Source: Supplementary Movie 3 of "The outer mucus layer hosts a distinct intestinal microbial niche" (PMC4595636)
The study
The authors use mice colonized with defined bacteria to compare the same species in the outer colonic mucus and in the intestinal lumen, looking at community composition, gene expression, metabolism, proliferation and bacterial movement.

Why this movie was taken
It is one of three movies of the same E. coli strain in different surroundings (in vitro medium, colonic outer mucus, luminal liquid). Here GFP-expressing E. coli MG1655 (green) are filmed in vitro in luminal intestinal wash from a JH-/- mouse; no tissue is described as part of the sample. Single panel, time-lapse confocal, one frame per second for 5 min (300 frames, printed clock 00:00 to 04:59, read as min:s), played at 15 frames per second. Scale bar 20 µm. The caption does not name the GFP plasmid or say how the sample was mounted.

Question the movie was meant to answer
What do individual E. coli do over 5 min in luminal intestinal fluid, and do they change position or orientation?

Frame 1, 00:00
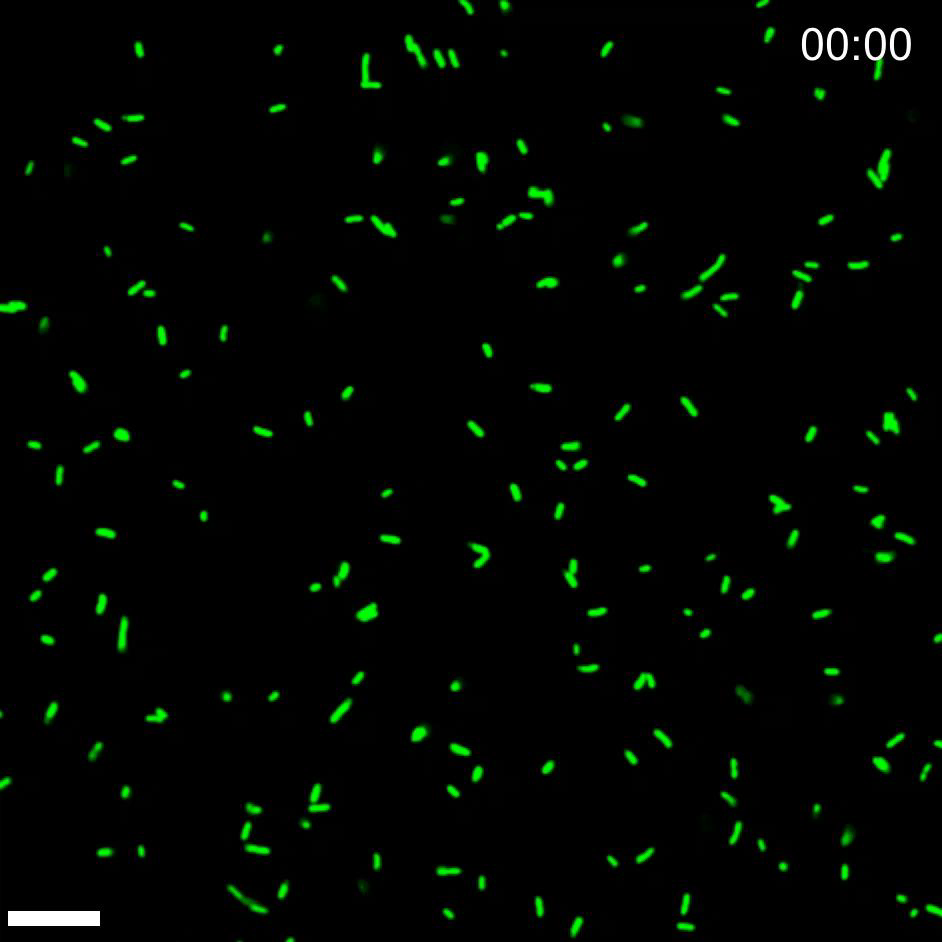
Each rod is a single E. coli MG1655 cell lit by GFP in its cytoplasm, suspended in fluid washed from the gut lumen of a JH-/- mouse. These mice lack B cells and therefore secretory IgA, so antibody should not be coating or cross-linking the bacteria. The wash probably carries soluble nutrients and host and dietary debris, none of it labelled. MG1655 can build flagella driven by the proton gradient and in other work swims at roughly 20 µm/s, alternating runs and tumbles. Such a swimmer could cross about one scale bar between frames, whereas a cell without active flagella would only jiggle and rotate by Brownian motion, or stay put if stuck. The movie tests which of these happens in luminal fluid.

At the start the population is well dispersed: well over a hundred cells, mostly 2–4 µm long, lie at all angles with no shared alignment. Some form V-, L- or end-to-end pairs, either unseparated daughters or cells touching by chance; a few longer rods may be close to dividing. Most lie flat in one focal plane, suggesting they have settled near a surface, while dimmer, blurred cells probably sit above or below it. One frame cannot show whether any are swimming.

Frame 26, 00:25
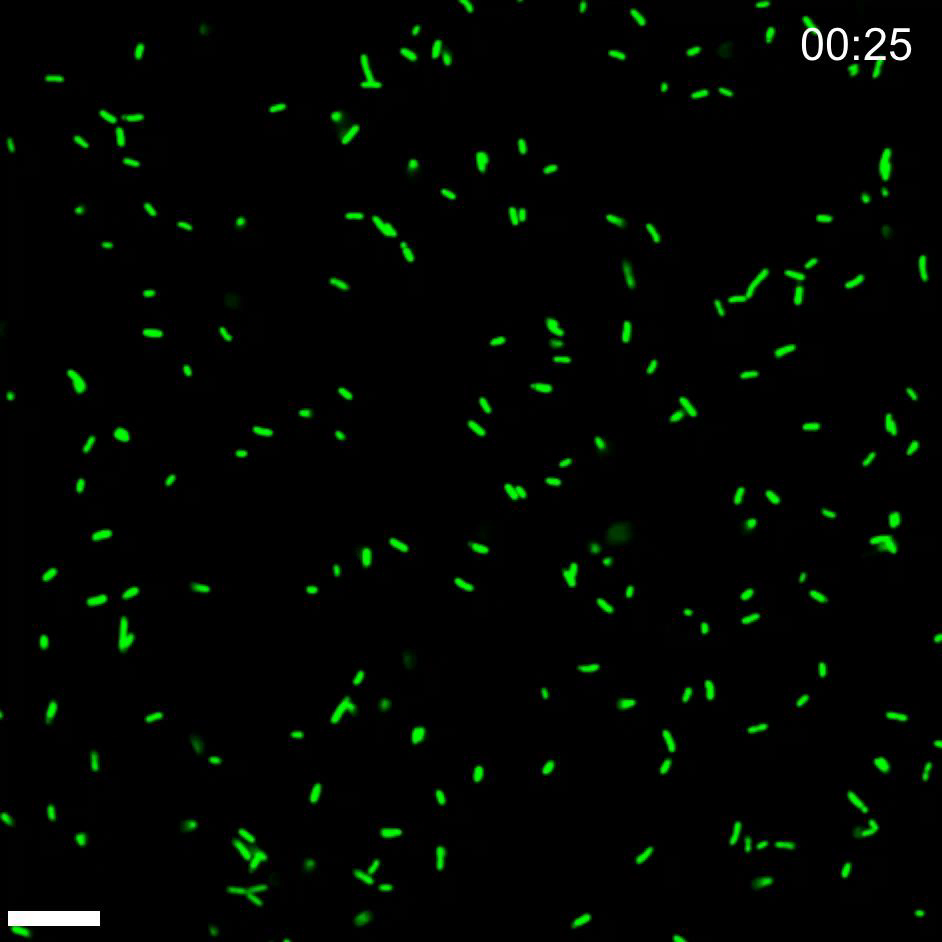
Most free *E. coli* are swimming, slowly, beside a smaller set that stays attached to something, probably the glass. Cells that can be followed from second to second keep their heading and advance about 1–4 µm each second: one rod at lower left travels some 50 µm in 18 s along a smooth path. Others trace arcs and closed loops about 15–30 µm across, and roughly two turns in three are clockwise as displayed. Brownian motion gives neither lasting headings nor a preferred turning sense, so flagella must be working. In other work *E. coli* circle clockwise over a solid surface when viewed from the liquid side (PMC13078776), which fits cells swimming close to glass.

About a fifth of the in-focus cells hold the same spot and angle for all 25 s, so bulk flow is ruled out. Some cells turn without leaving: one arm of the L-shaped pair swings across its partner and back, and a long rod sweeps through a wide angle about its contact with a neighbour, as if held at one end. One clump at the field edge is gone after about 20 s, so attachment can be reversible. Dim, blurred cells move in depth.

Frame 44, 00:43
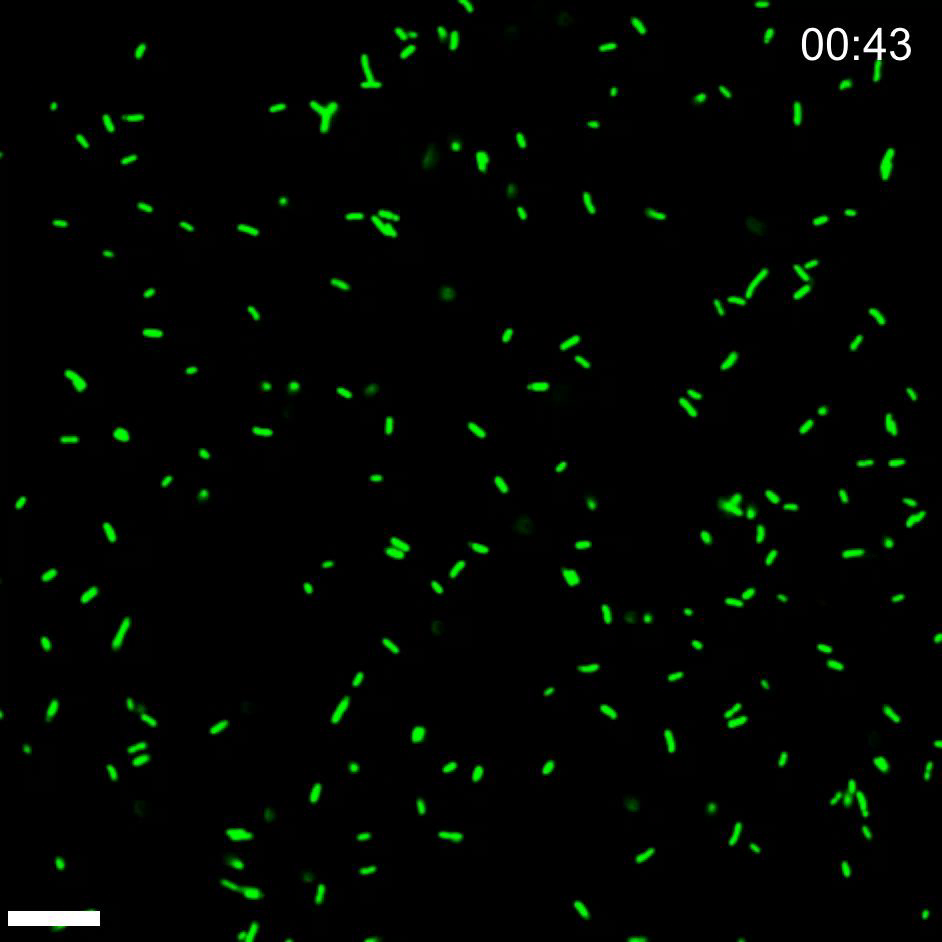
Free cells keep swimming at a few micrometres per second. One long rod right of centre runs some 50 µm in 18 s, at about 3.4 µm/s, and meets a clump near mid-height by 00:42. Another rod in the right half follows a clockwise curve, tipping briefly out of focus, and from about 00:39 it spins on a small spot instead: its body centre circles clockwise with a radius of about 2 µm, one turn in roughly 3 s. A pole held on the glass while a flagellum keeps driving the body would give this. Thermal motion would not repeat the same turn.

Contacts turn over around the attached rods. One rod loses its partner and acquires another at its opposite end by 00:34, which stays to 00:43. A V-shaped pair closes into a compact body without leaving its spot, while free cells join a cell near the top to form a Y. These new pairings are encounters made by swimming cells; no division is visible.

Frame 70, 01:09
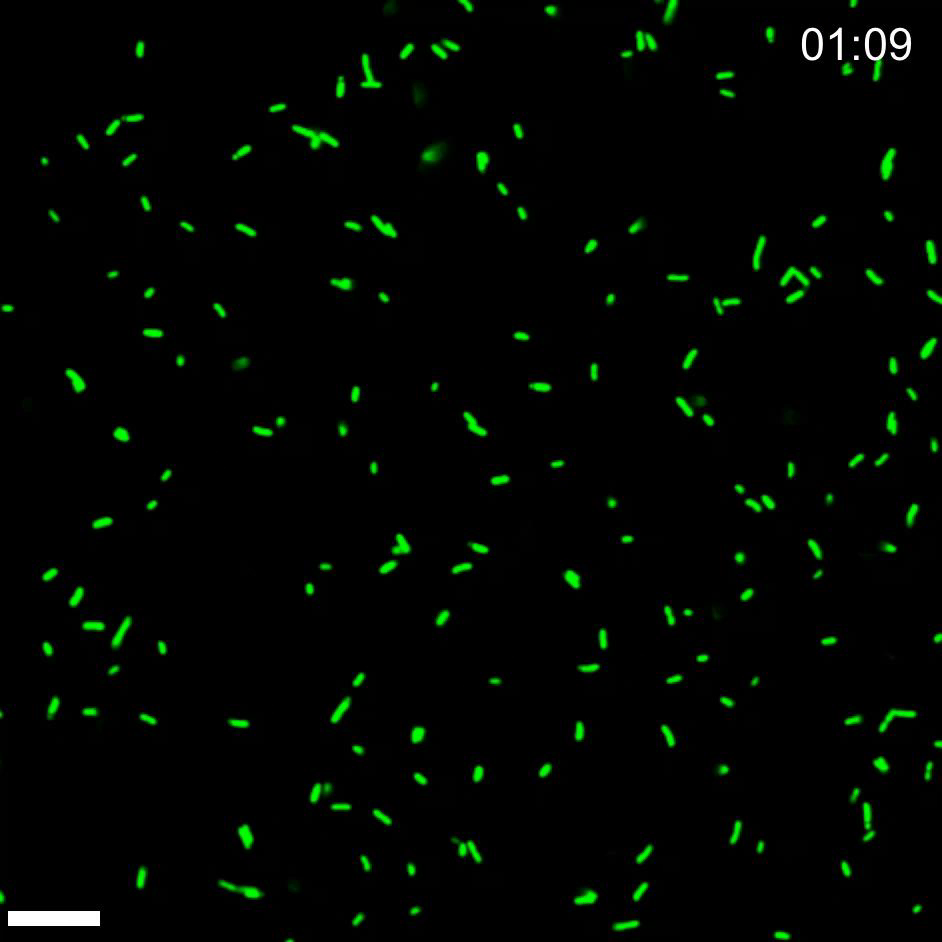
The spinning rod in the right half shows that a cell can stay in one small area and still be driven. It goes on turning clockwise about once every 3 s on nearly the same spot, even as other cells come against it; diffusion would scatter its direction. Its body points mostly toward and away from the centre of its circle, as expected if one pole is held. Elsewhere free cells continue smooth runs and loops of about 2–3 µm/s, again more often clockwise than not.

Contacts remain short for many cells. A second rod touches the end of the long rod toward the right by 00:52. By 01:00 the two bridge to the neighbouring group as an end-to-end chain, but at 01:05 the chain breaks beside the long rod, which then swings upright. The second rod stays with a partner as a Λ. The multi-cell clump near mid-height has opened into separate rods by about 00:51. Such weak adhesion fits fluid that probably lacks IgA to cross-link cells, though there is no IgA-containing comparison here.

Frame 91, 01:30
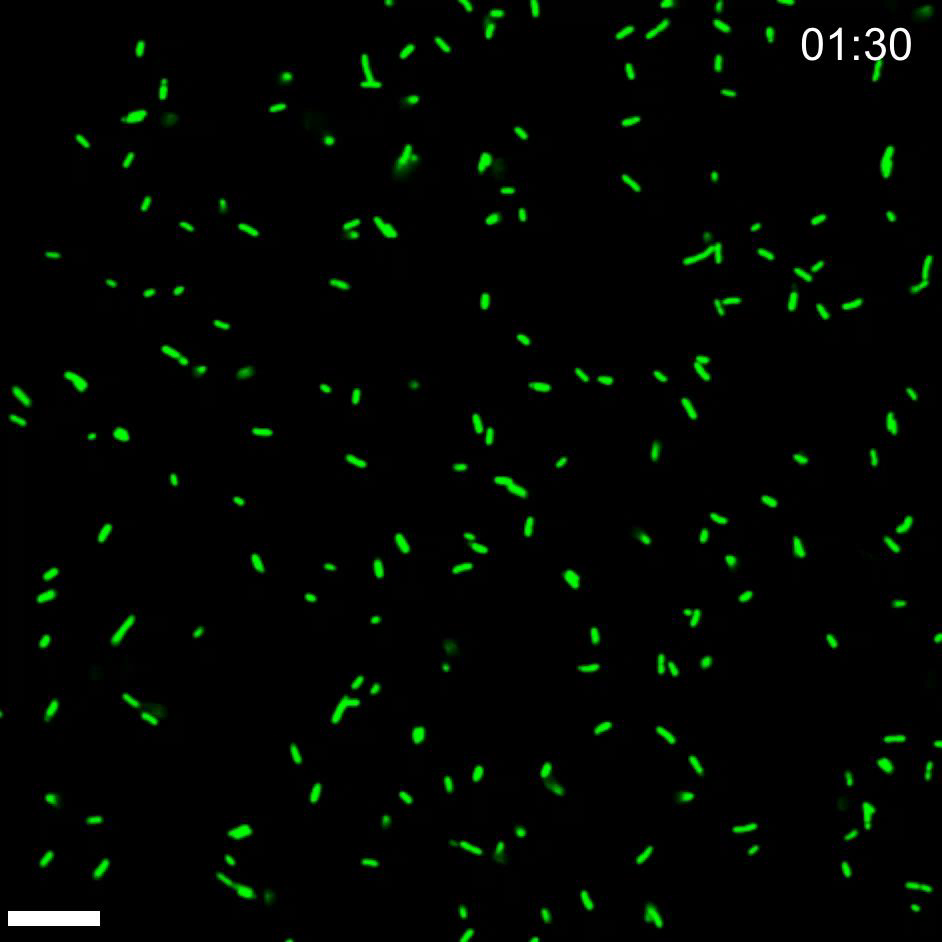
Running, circling and spinning on the spot continue side by side. Near the upper right a small rod covers about 30 µm in 8 s, roughly 4 µm/s, while the spinning rod below the long rod completes about four clockwise turns in 15 s. Both need working flagella.

The long rod toward the right, which had been held, now moves. From 01:09 it leaves its upright position, turns by roughly 90°, and travels about 11 µm by 01:20. It then shifts only a micrometre or two by 01:30, while other cells come up against it. Diffusion would typically carry so long a rod only a few micrometres in 11 s, and nearby attached cells do not move with it, so flagellar propulsion is likely; crowding or a hold on the surface could explain the stop.

Attachment to the surface outlasts contact between cells. Below the long rod, one fixed rod has a neighbour at its lower end at 01:16 and is alone by 01:25.

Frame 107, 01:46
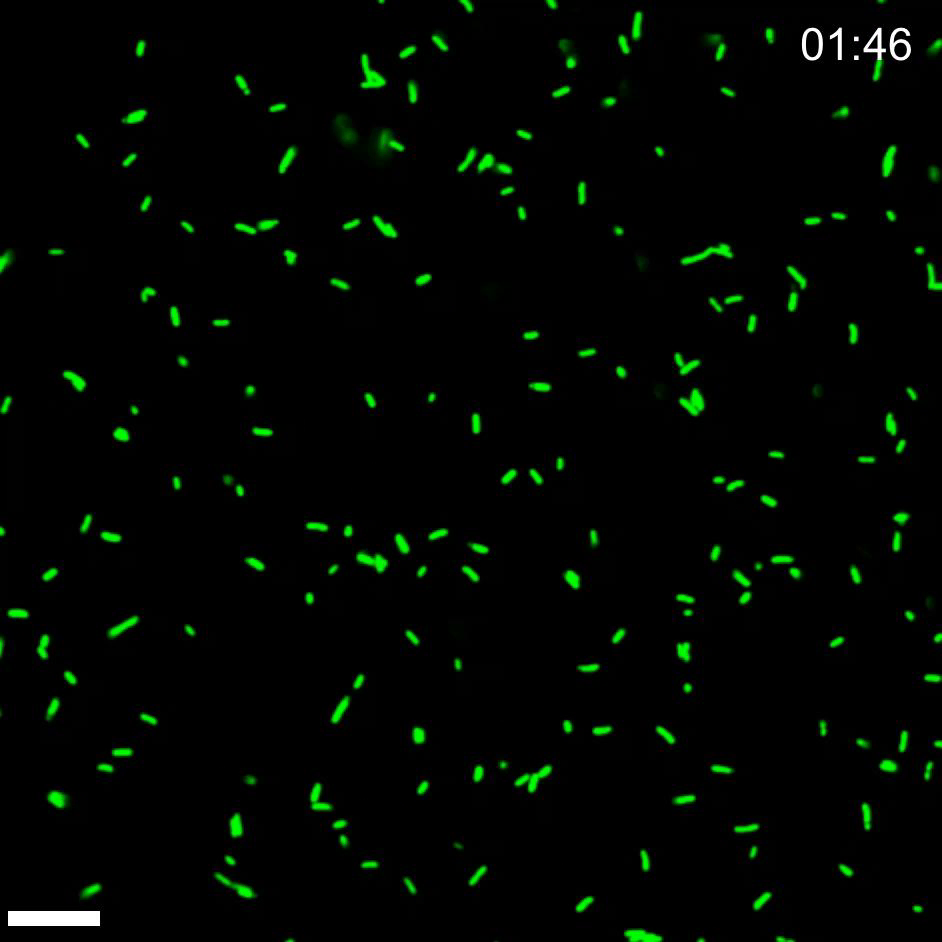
The long rod toward the right is now held in place rather than merely pausing. From 01:30 to 01:46 it keeps nearly the same position and angle, whereas a free cell whose flagella had stopped would still drift and rotate by Brownian motion. This favours a hold on the surface over crowding as the reason it stopped. The upright rod at its far end gives way to an end-to-end chain by 01:38, which persists.

Around it the swimmers keep going. A small rod entering at the lower edge runs about 47 µm in 16 s, and another at lower left about 40 µm, both near 3 µm/s on gently curved paths. The rod spinning below the long rod continues clockwise at about one turn in 4 s. A long rod on the left swings toward horizontal and partly back around nearly the same spot, probably hinged at one end. Held, spinning and running cells therefore share the same fluid at the same time, so the difference lies in each cell's contact with the surface or in its own motors.

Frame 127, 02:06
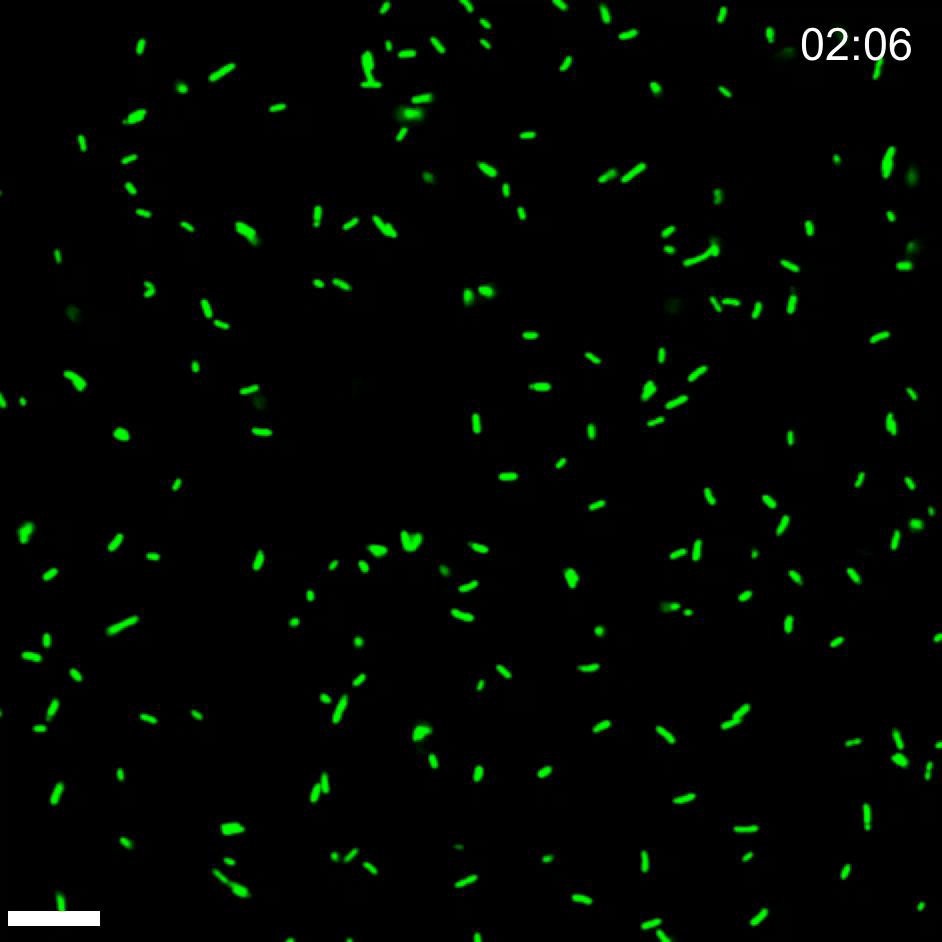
Flagellar swimming is clearest in the long paths now under way. The small rod that entered at the lower edge has kept going, adding about 56 µm in 20 s at 2.9 µm/s, and a longer rod left of centre sweeps a broad clockwise arc of about 50 µm at a similar speed. Diffusion would carry a cell only about 5 µm in that time. The rod below the long rod continues to turn clockwise on its spot.

Attachment of the long rod toward the right holds: it has kept its place and angle since about 01:30, while the neighbour at its far end goes from lying end to end to standing upright, partly out of focus. A surface hold explains this better than paused flagella. The clump right of centre, gathered around a fixed rod, stretches and has separated into rods and small pairs by 02:06, again showing weak cell-to-cell adhesion between bacteria that can swim away.

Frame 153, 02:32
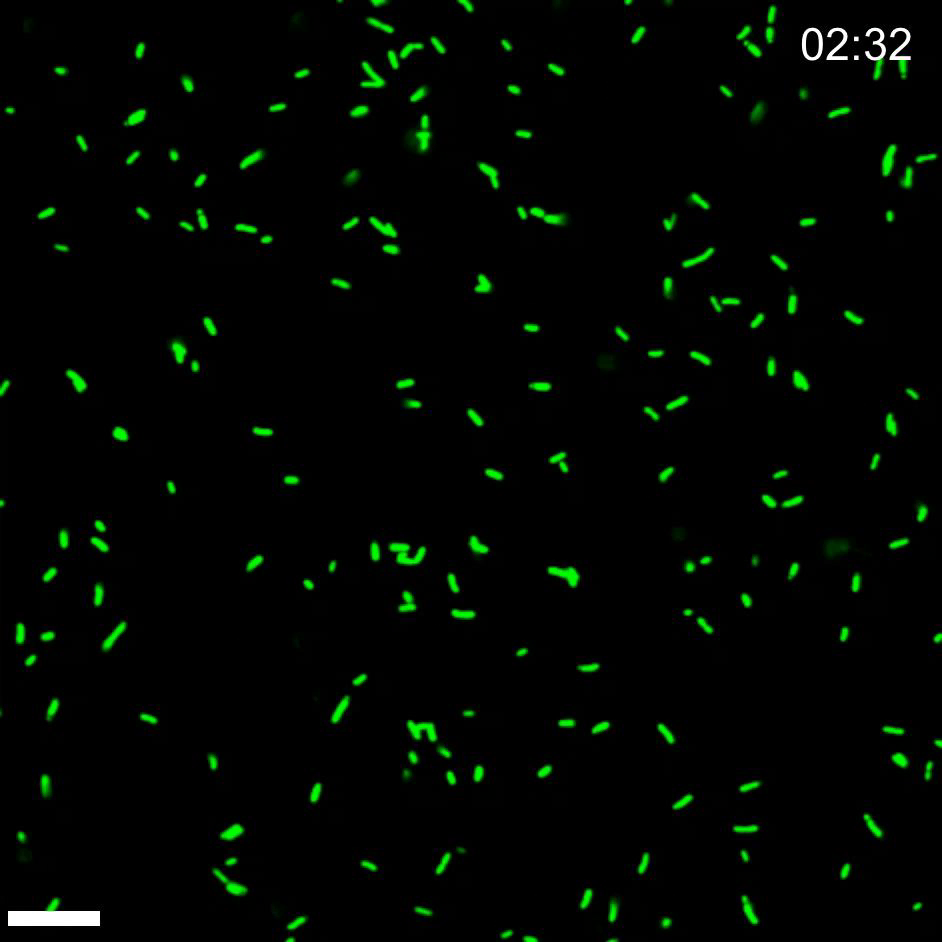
One *E. coli* now makes the longest straight run so far: it crosses more than half of the upper field, about 112 µm in 26 s, at a steady 4.3 µm/s with its body along its path. The two slower long-distance swimmers also continue. No fixed neighbour moves with them, so this is propulsion and not flow. It is still well below the 20 µm/s often used for *E. coli* (PMC4438609); drag near the surface, a thicker fluid or weak proton-driven motors could each slow the cells.

Some contacts last. Two neighbours above mid-field form a compact body by 02:10 and keep that form and place to 02:32, probably because at least one is attached. Toward the right, another compact pair has formed by about 02:15 and turns clockwise nearly on the spot, about half a turn every 7–8 s. Its steady sense means that at least one partner is driving it. The spinning rod left of this pair also keeps turning clockwise. The firmly attached rods have not moved, including the long one toward the right.

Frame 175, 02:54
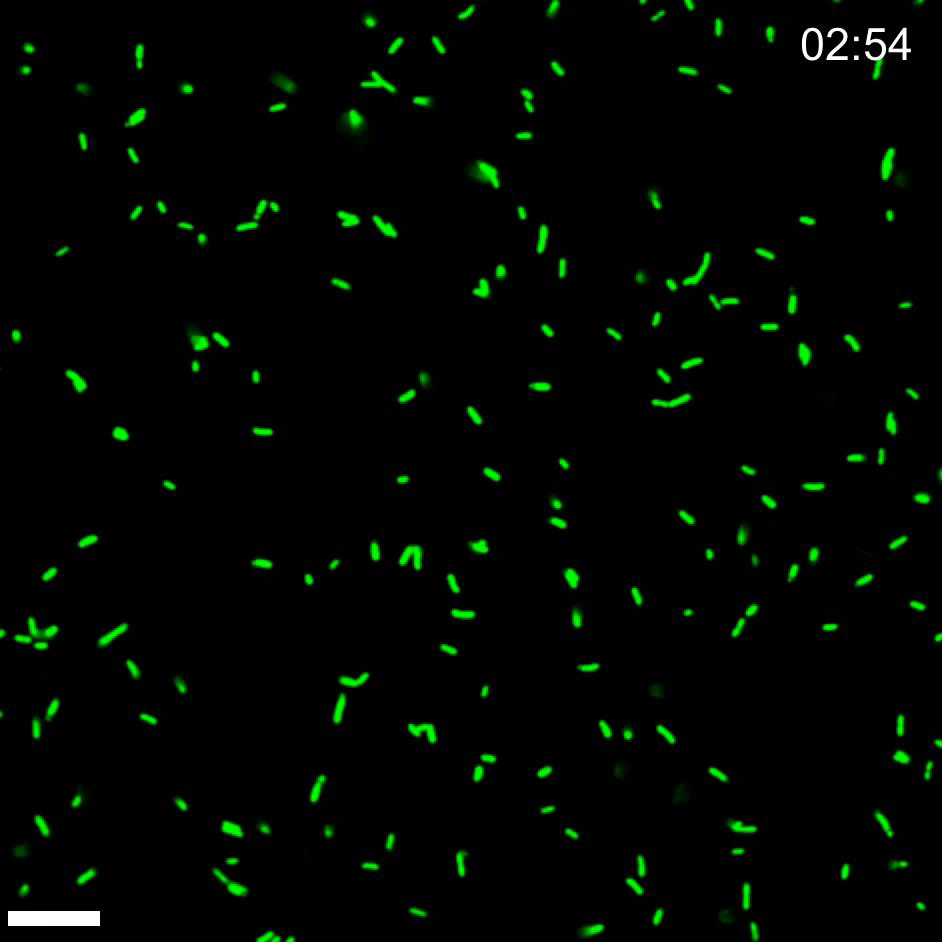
Surface contact stops a spinning cell here. The rod that had been circling below the long rod halts at 02:36 and keeps one place and angle to 02:54, probably because more of its body has stuck to the glass. A free cell would have kept jiggling.

Other cells show the driven turning directly. Above mid-field a long rod lies upright at 02:43 and then turns steadily counter-clockwise, nearly one full turn in 11 s, while drifting only a few micrometres. Near the bottom a free rod swims clockwise round a circle of about 5 µm radius at 2.7 µm/s. The compact pair toward the right keeps turning clockwise. Most free cells favour clockwise, so the opposite sense of the long rod may mean that it is held differently or pushed by its motors the other way.

The long rod toward the right stays put until 02:50, but by 02:54 its angle is steeper and the chain it belonged to has bent. It is probably held near one end and can pivot.

